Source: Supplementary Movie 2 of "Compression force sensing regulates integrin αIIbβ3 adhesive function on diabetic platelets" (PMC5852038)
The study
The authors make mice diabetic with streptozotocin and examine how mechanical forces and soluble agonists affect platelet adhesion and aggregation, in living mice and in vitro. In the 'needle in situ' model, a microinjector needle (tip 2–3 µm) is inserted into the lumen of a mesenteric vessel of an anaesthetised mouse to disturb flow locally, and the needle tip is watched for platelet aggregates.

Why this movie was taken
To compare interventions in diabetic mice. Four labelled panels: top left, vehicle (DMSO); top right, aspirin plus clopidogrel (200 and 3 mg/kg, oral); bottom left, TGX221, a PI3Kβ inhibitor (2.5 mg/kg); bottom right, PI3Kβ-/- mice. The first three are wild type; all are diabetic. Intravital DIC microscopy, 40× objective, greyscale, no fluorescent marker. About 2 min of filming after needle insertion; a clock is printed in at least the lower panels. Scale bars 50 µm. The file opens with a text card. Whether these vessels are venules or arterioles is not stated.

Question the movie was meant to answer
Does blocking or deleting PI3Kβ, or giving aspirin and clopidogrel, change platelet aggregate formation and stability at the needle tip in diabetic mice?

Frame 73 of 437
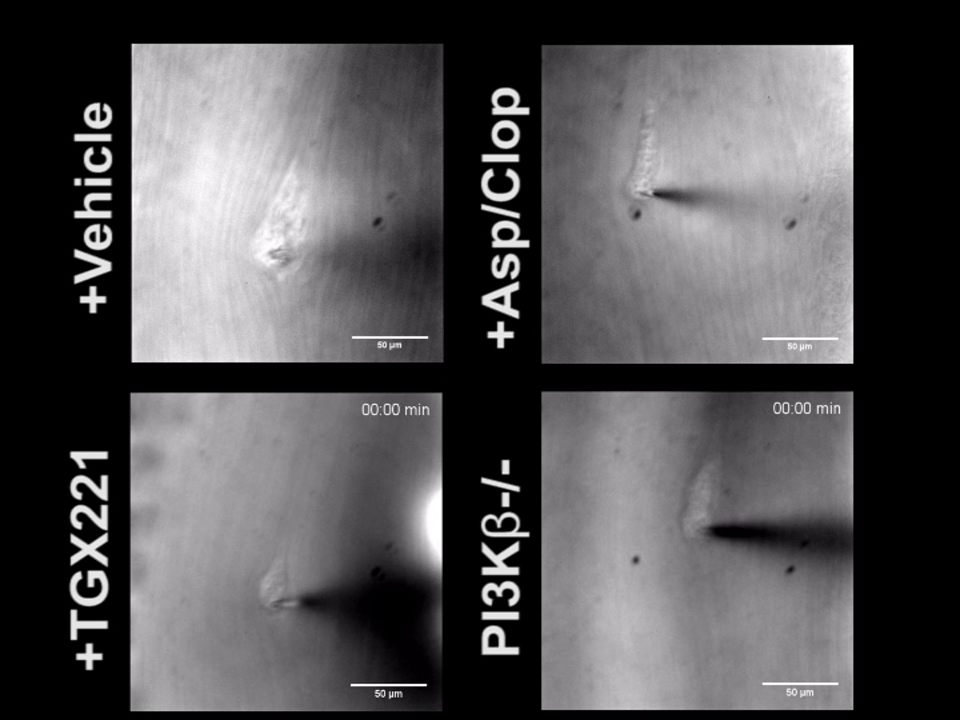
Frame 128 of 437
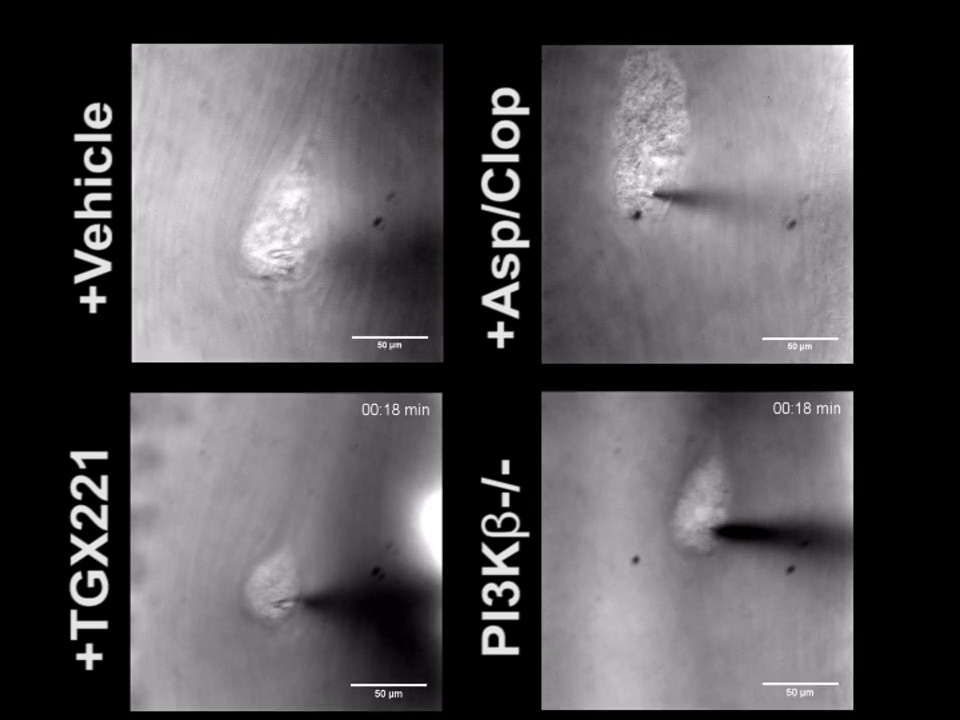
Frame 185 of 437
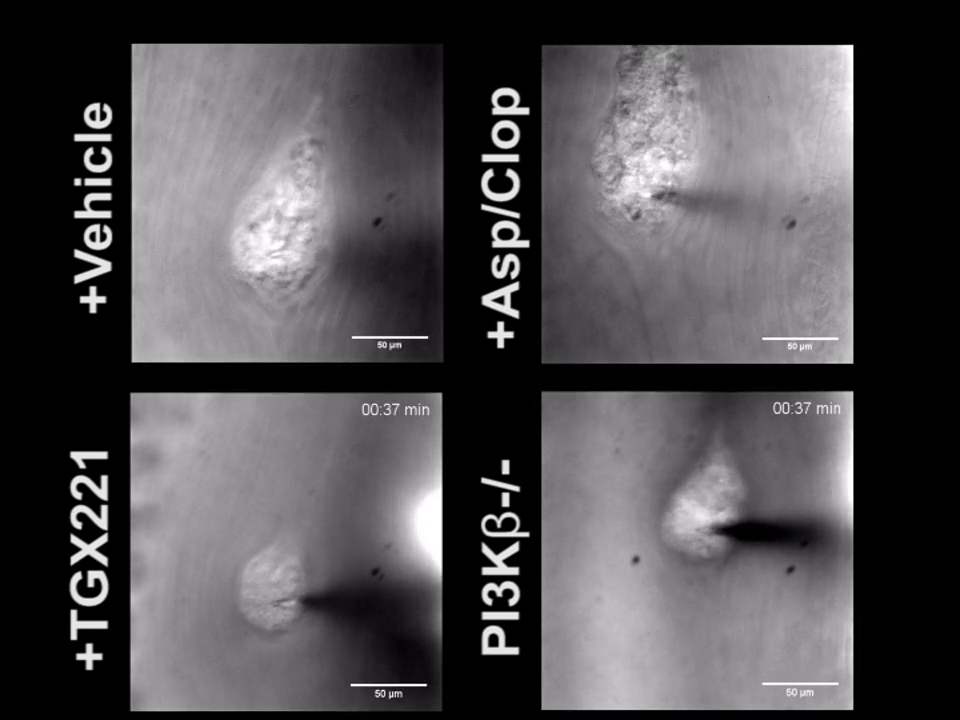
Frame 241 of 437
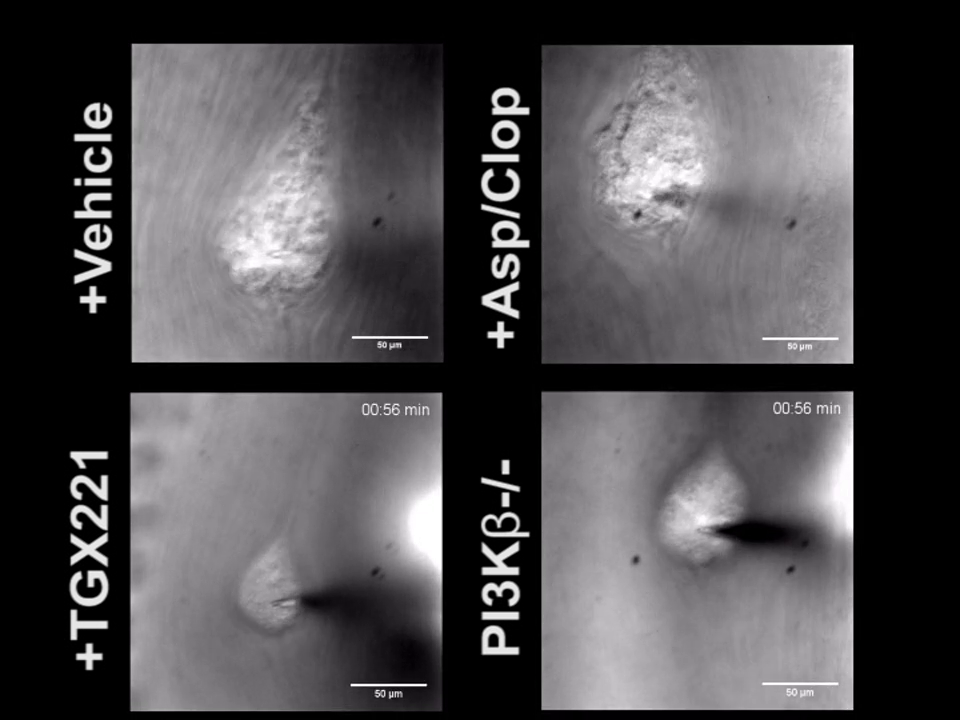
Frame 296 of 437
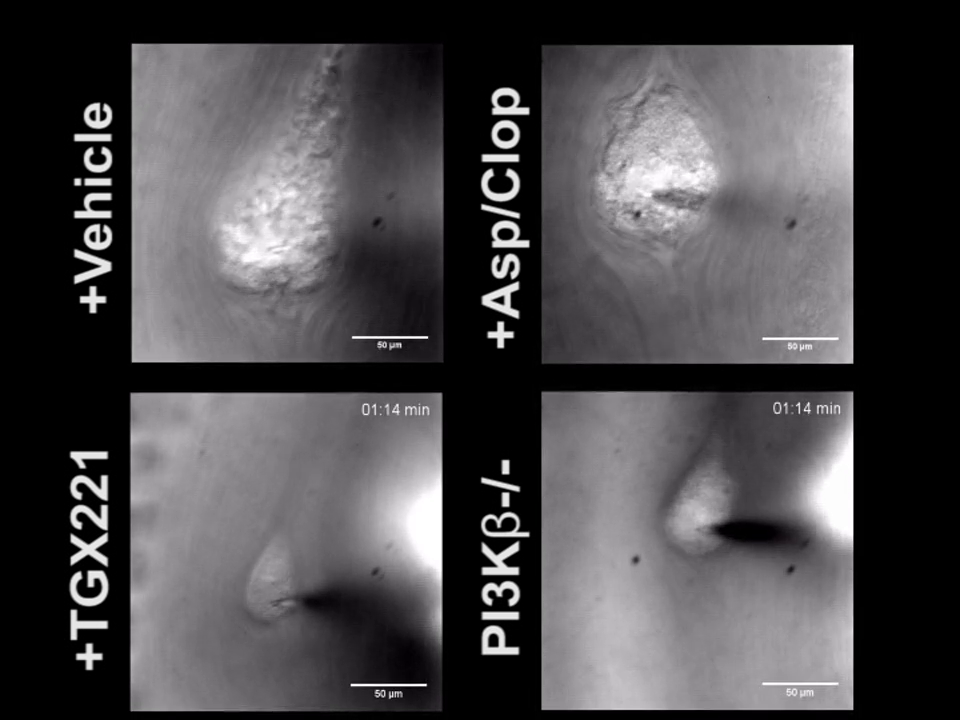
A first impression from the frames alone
The dual-antiplatelet aggregate packs down against the flow, while the vehicle aggregate shows no matching retraction. Seen: the long granular mass shortens from its downstream end, its granules move toward the needle, and it becomes a compact teardrop. Drag acts in the opposite direction. Thromboxane and ADP signalling normally support contraction, so clear retraction in the drug-treated mouse but not in the vehicle mouse is the reverse of the simple expectation. Inference: residual platelet contractility in a loosely filled mass that has room to shorten, or a recirculating eddy pushing platelets back, or incomplete drug action. The vehicle mass may also contract while new platelets hide the change.

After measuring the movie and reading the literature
Platelet clump pulls back against blood flow
In one mouse given aspirin and clopidogrel, a platelet clump on a needle tip shortened and packed down against the blood flow; clumps in three mice without those drugs also moved back upstream, though packing down was clear only in the drugged mouse, so one movie cannot tie it to the drugs.

What could not be tested comes first: the movie carries no myosin inhibitor, no flow tracer, no drug assay, and one aggregate per condition. Cause is therefore inference.

The motion itself is real. In the aspirin/clopidogrel panel a long granular tail leaves the field, then its granules converge on the needle. At 8-40 s, 232 of 239 accepted tracks beyond 25 µm moved upstream. Four complete long tracks each lost 30-34% of their distance to the tip by 61 s; of two other seeds, one was lost early and one never tracked. Length and width both shrank, giving an in-plane area strain rate of -1.49 %/s [-1.80,-1.11]. Background and needle were stable, and flow is upward.

The claimed contrast survives only in weakened form. Upstream motion is not peculiar to the drug: distal tracks moved upstream in vehicle (16 of 17), drug-free non-diabetic (89 of 114) and drug-free diabetic mice (104 of 144). That makes 4 of 6 aggregates; PI3Kβ-/- was weak and TGX221 showed no axial shortening. But packing down, as net in-plane compaction, was clear early only in the treated mouse, 1 of 6. Vehicle compaction is suggestive and disappears with strict tracks (n=17). The diabetic mouse in Movie 1 shortened while widening, with no net compaction. The PI3Kβ-deficient and TGX221 aggregates spread. The vehicle aggregate resumed retracting at 88-121 s (28 of 29 tracks), with net compaction, hidden in stills by growth.

The likeliest account is consolidation of a loose, anchored aggregate, most visible where the tail was longest. A persistent granule pattern and proportional shortening argue against an eddy. Elastic recoil remains possible, because the treated aggregate lengthened again after 64 s at about 0.75 %/s, as it would if flow recovered or contraction relaxed. Tilting out of the focal plane could add to the apparent shrinkage. A drug effect cannot be excluded, nor supported, from single aggregates of different starting shape.

The paper plots aggregate area and reports no change with aspirin/clopidogrel. Supplementary Figs 1 and 2 show area and stills only. I found no description of internal motion. The nearest paper opened shows platelet clots contracting in vitro, reduced by aspirin and ADP blockade; the strongest compaction here, under both drugs, runs against that trend, but without replication. What is left as new is the in vivo tracking of upstream packing and its reversal: a new setting for a known behaviour.

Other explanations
(1) Elastic recoil as drag falls, then restretching as flow returns: fits the reversal; not excluded since flow is unmeasured and my proxy was ambiguous. 0.25. (2) Rounding or reshaping by platelet addition, without contraction: fits M1 DM and PI3Kβ-/- (shortening with widening, divergence >=0); rejected for Asp/Clop, where both axes shrink. 0.05 for Asp/Clop, likely for the others. (3) Recirculating eddy: disfavoured because the granule pattern persists and four complete tracks shorten by the same 30-34%. 0.04. (4) Drift or needle movement: background and tip static. 0.02. (5) Out-of-plane sinking or focus: may add to apparent in-plane shrinkage; only 2D was seen. 0.08. (6) A true drug effect (looser packing, hence more compaction, or stronger contraction): Asp/Clop has the largest compaction, but n=1 per arm and starting shape differs. 0.15. (7) Failed drug action in this mouse: not testable.

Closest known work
Nearest opened: PMC9192180 (opened in passages): platelet clots formed from flowing human blood contract after flow is stopped; aspirin and ADP inhibitors each reduce global contraction, more in combination. Same: shortening of platelet masses under these blockades. Differs: in vitro, collagen, P-selectin-positive core, no flow while contracting; and its direction is opposite to the Asp/Clop panel being the strongest. It cites Ono et al., Blood 2008, on a fibrin-independent platelet contractile mechanism; I could not find or read that paper, and it may describe this directly. PMC6416331 (opened in passages): aggregate force in shear gradients falls with myosin, αIIbβ3, P2Y12 or thromboxane inhibition; force, not motion. PMC6763557 (opened in passages): review, tether restructuring and core consolidation of discoid aggregates. PMC10877441 (opened in passages): low-dose blebbistatin abolishes thrombus contraction, not build-up. PMC5852038 (source, opened): same recordings, area only. Left as new: in vivo tracking of upstream packing in needle-tip aggregates and its reversal.

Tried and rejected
Unmasked PIV was swamped by static background and gave inconsistent strain signs; replaced by texture-masked, forward-backward tracks. Patch-level bootstrap treated overlapping patches as independent; replaced by spatial blocks. My earlier conclusion that early retraction is a general feature was too wide: block-tested compaction is clear in only 1 of 6 aggregates and TGX221 does not retract. Texture segmentation saturated at window edges for Asp/Clop. Flow proxy uninterpretable. Vehicle needle registration failed once covered. Not runnable here: myosin inhibition, tracer flow map, ex vivo drug check, 3D volume.

